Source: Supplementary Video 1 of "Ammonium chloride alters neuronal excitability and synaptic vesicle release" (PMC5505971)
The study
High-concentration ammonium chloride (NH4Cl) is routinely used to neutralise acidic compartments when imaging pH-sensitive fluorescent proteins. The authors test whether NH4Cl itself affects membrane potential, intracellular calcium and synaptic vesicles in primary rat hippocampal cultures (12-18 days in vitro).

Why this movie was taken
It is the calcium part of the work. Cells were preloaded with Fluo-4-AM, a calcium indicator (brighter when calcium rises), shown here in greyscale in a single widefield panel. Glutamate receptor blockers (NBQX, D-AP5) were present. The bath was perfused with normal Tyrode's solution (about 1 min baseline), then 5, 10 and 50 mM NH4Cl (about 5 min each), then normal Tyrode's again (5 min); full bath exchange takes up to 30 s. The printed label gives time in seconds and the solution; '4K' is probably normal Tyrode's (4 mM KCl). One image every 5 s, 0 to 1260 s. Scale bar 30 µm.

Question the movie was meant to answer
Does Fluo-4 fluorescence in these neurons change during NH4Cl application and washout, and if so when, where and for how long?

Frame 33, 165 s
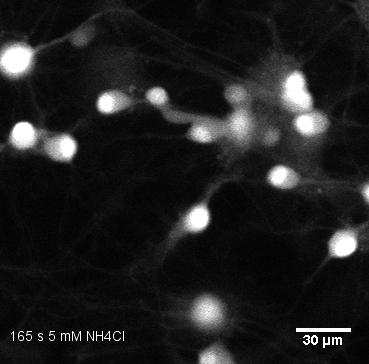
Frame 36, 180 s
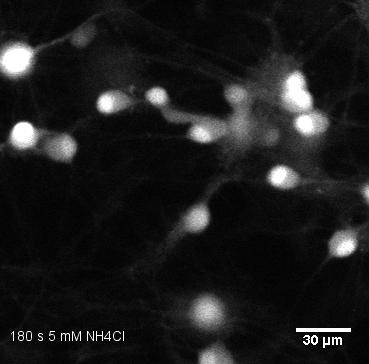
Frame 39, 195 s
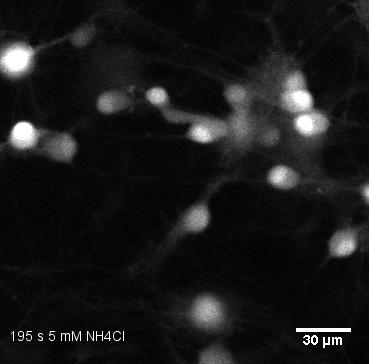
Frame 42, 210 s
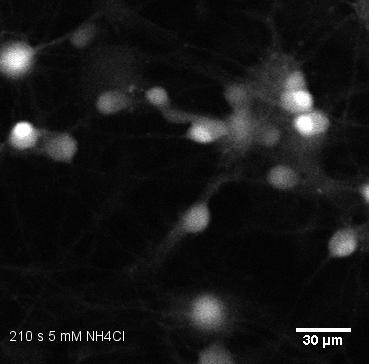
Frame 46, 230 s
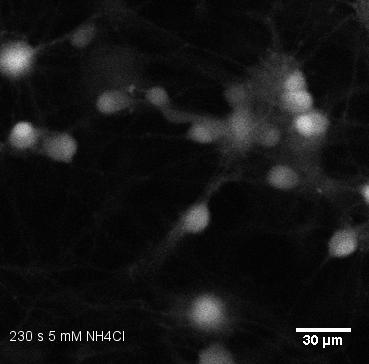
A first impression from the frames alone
Cells that recover late from 5 mM tend to be the ones that fail to rise in 50 mM. Frames: the middle and lower right-hand cluster cells, the soma at the cluster's left edge and the small rounded soma on the process leading to it hold their 5 mM signal long, and stay low through the 50 mM rise. The central neuron, the right member of the pair and the broad cluster soma recover early and rise clearly in 50 mM. Touching right-hand cells split the same way: the uppermost recovers first and rises later, the others do neither. The left member of the pair is an exception (late, yet rises). Inference: there may be two neuronal types, or a long first calcium load may leave stronger calcium-dependent channel inactivation, emptier stores or stimulated pumps, so that the first dose sets the response ten minutes later. The notes treat the two sets of differences separately.

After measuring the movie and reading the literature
Slow first recovery goes with weak later response
In one dish of rat brain cells, 4 of the 7 cells slowest to recover from a mild ammonium chloride dose stayed below their previous brightness when a ten-times stronger dose came about ten minutes later, against none of the other 11, but one movie cannot say whether the first dose caused this.

These cultured hippocampal cells meet ammonium in rising doses. At 5 mM almost every soma brightens for one to two minutes. At 50 mM all but one dim first; some then brighten strongly and others hardly at all. The first reader proposed that cells holding the 5 mM signal longest are those that fail at 50 mM.

The decisive tests are missing: 50 mM on naive cells, a subtype stain, and more dishes. What can be said concerns 18 somata in one field.

Among the 7 slowest to recover, 4 stayed below their previous level in 50 mM, against 0 of the other 11 (p=0.011, cut chosen afterwards). As a graded relation, recovery time and 50 mM level correlate at -0.69, stable to ROI choice and to removal of any one cell, and found again in automatic ROIs, though weaker (-0.45) when three dim ROIs are added. 

Several results cut the other way. Counted from the dip before the rise, the correlation is only -0.42, p=0.08, because slow cells also dip deeper. Without five cells it is -0.53, p=0.06. A median split is not significant. One late cell rises well, two early or mid-range ones do not, and the soma below the cluster is intermediate. I therefore call the observation partly confirmed: slow cells tend to sit lower in 50 mM, but 'fail to rise' overstates it.

The clear non-risers are not dead or empty of dye; they brighten sharply on washout. Swelling or pH may dim some cells, but recovery time still predicts the 50 mM level once dip depth is allowed for (-0.63).

Cause is untested. The source paper ties the 5 mM rise largely to stores and the 50 mM rise to depolarisation and calcium entry, so cells differing in these would give the pattern without memory. GABAergic and glutamatergic neurons respond to NH4Cl at different times. Yet in onset-matched cells onset tells nothing while recovery time does, and all 8 patched neurons in Fig. 1B depolarised. History is thus a close rival: the authors saw a larger response when 50 mM came alone and suggested desensitisation. They show pooled means only (Fig. 2). I lean slightly towards pre-existing differences; both may act.

The other two movies use other dyes, so nothing can be replicated. What remains new is a per-cell link in one field, a modest new case of known heterogeneity or known history effects.

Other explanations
1) History: the longer first load inactivates channels, empties stores or stimulates pumps. About 30%. For: the authors saw a much larger rise with 50 mM alone and suggest 'an inhibitory or desensitizing effect of the preceding 5 and 10 mM'; off-time predicts response in onset-matched cells and given onset (-0.65, p=0.004; -0.47, p=0.06 without one outlier). Against: left of pair had a long load and rose; the bottom cells had moderate loads and did not. Naive-cell test not available. 
2) Dimming by swelling, pH or dye behaviour that lowers the level in late cells. About 15%. For: late cells dip deeper at the switch to 50 mM (dip v off-time -0.56 to -0.57, p about 0.015), counting from the trough weakens the link to -0.42, and the small soma on the process broadens (21 to 27 px, back to 19), its ratio going from 0.79 to 0.86 in a 10 px ROI (1.17 at 18 px, where neighbouring neurites enter). Against: off-time still predicts response given the dip (partial -0.63, p=0.005); dip does not significantly predict response (p=0.13); the left-edge soma stays below 1 at all radii. 
3) Chance or overlap in one field. About 10%. Controls: checks (no neighbour or position effect). 
4) Non-risers are astrocytes. Under 5%: clear non-risers rise 2.6-3.7 x in 5 mM, while astrocyte signals are reported several times below neuronal ones. No marker. 
5) Perfusion front, drift, bleaching, dye loss: disfavoured; shift under 0.4 px, no position effect, four clear non-risers return to 1.19-1.33 x F0, though lower right reaches only 0.92.

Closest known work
Nearest: PMC5505971 (source, opened): same movie, desensitisation inferred from means. Left as new: only the per-cell link between 5 mM duration and 50 mM level, in one field of 18 cells. 
PMC12839610 (opened, passages): rat hippocampal cultures, 8 mM NH4Cl; GABAergic neurons early, glutamatergic 30-40 s later. Same: cell-type differences in NH4Cl calcium responses. Differs: onset not recovery, and no later high dose in the passages read. 
PMC4517767 (opened, passages): NH4Cl in hippocampal co-cultures, representative neurons and astrocytes; no cross-dose per-cell correlation in the parts read. 
PMC5414667 (opened, passages): store-derived transients in astrocytes and a rise on removal; no neurons. 
PMC9396413 (opened, passages): earlier KCl depolarisation subdues later activity in cortical neurons; a history effect, other stimulus. 
PMC6660054 (opened, passages): ammonia raises Fluo-4 puncta; endpoint only.

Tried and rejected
Saturation: many somata clip in the 5 mM peak (up to 92% of ROI pixels), so peaks and integrals were not used. Baseline brightness: partial given F0 -0.68. Pixelwise correlation near zero (-0.05), because neuropil and glow dominate; the claim is for somata only. 50 mM rise latency does not follow off-time (0.15, p=0.56), nor do the 10 mM step (-0.31, p=0.20) or final washout level (0.40, p=0.10). Late cells creep upward more during 50 mM (0.56, p=0.015). Washout jump v response (-0.87) shares a denominator, so is not independent. Onset as strong evidence for cell type: withdrawn after the onset-matched test. First automatic segmentation failed and was rerun.

